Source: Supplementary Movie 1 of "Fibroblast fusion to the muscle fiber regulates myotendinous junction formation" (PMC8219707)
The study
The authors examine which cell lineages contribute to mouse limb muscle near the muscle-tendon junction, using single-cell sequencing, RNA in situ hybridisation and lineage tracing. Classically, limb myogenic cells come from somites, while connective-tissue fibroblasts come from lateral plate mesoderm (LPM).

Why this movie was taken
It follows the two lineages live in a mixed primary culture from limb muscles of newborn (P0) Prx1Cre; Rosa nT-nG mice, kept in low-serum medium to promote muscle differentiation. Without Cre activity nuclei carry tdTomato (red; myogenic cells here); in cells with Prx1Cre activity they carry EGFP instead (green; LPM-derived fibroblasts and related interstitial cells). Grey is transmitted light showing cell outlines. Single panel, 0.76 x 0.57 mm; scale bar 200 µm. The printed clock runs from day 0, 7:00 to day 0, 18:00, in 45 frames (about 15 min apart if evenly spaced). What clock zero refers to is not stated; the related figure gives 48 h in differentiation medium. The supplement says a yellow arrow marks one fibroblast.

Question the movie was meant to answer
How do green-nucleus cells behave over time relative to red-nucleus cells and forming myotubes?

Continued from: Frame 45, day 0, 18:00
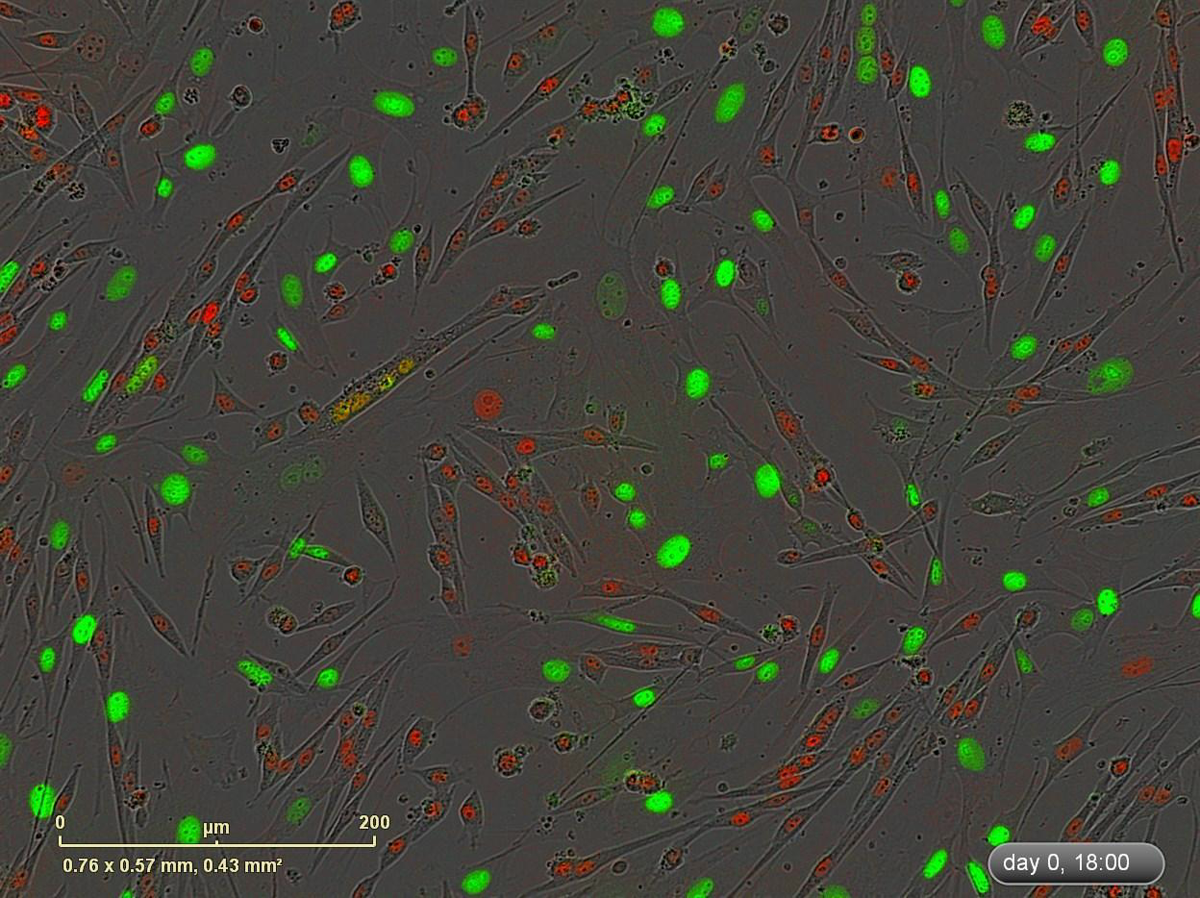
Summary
Newborn limb muscle is rebuilt here from tdTomato-positive myogenic cells, which form myotubes, and EGFP-positive LPM-derived cells, which mostly crawl between them and divide. At 7:00 one myotube holds three tdTomato nuclei. A weakly EGFP-positive cell settles on it from 8:45, and their boundary disappears by 9:30–9:45. The nearest fibre nucleus then gains EGFP, its share of the signal rising from about 0.17 (9:00) to 0.30 (9:45), 0.47 (10:15) and 0.57 (11:00). The arrowed nucleus gains tdTomato by 10:30, and the two farther nuclei gain EGFP by 11:00. The labels level along the row by 14:00–15:00, while most single tdTomato cells stay near 0.18. The myotube repeatedly retracts and re-extends (10:30, 11:00, 12:30, 13:45), probably through changing adhesion and contraction. Its nuclei spread (14:30–15:30), gather (16:00–17:00) and park (17:30–18:00), which suggests motor transport in shared cytoplasm. A pair near the top had already begun to converge in label between 7:00 and 8:30. EGFP cells divide throughout, and some tdTomato cells divide near 14:00 and 16:30.

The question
Most EGFP cells remain single, motile and mitotic, touching myotubes only briefly (9:15–9:45, 13:30–14:00, 15:00–16:00). A minority fuses. The best evidence is the ordered exchange of both reporters from 9:45 to 11:00: it starts while the nuclei are about 30 µm apart, persists after they separate, and leaves four dual-labelled nuclei at 18:00, so overlap does not explain it. The converging pair at 7:00–8:30 is probably a second case. No frame resolves membranes opening, and the arrowed nucleus and its partner could have been confused while touching (10:15–10:30), but both end with both reporters. EGFP reports Prx1Cre history, so the entering cell need not still have been a fibroblast; related work in limbs proposes that such cells turn myogenic before joining myotubes near tendons (PMC8219714).

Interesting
First, reporters spread in order of distance, reaching the nearest nucleus within about an hour and the farther ones later (9:45–11:00), then levelling. Import of shared reporter protein fits this speed. Cre entering somite-derived nuclei could add to the later EGFP but would probably act more slowly. The sharing is well supported; its mechanism is inferred. Photoconverting the reporter, or genotyping single nuclei, would separate these.

Second, myotube nuclei reverse direction, spread, regroup and park (11:00–18:00), even when the arm moves the other way (12:30–12:45). Dynein and kinesin-1 position nuclei in other young myotubes (PMC8500715). I am confident of the movement but not of its cause here. Labelled microtubules and motor inhibition would test it.

Third, three EGFP-dominated nuclei near the top edge keep their order while advancing (15:00–16:00), pausing, then retreating together by about 30 µm (16:30–18:00). They could belong to a syncytium with a large LPM-derived share, or be cells in a file; their tdTomato is faint by the end. My confidence is low to moderate. A membrane marker with myosin staining would decide, and blocking Myomaker would test whether such rows need fusion.

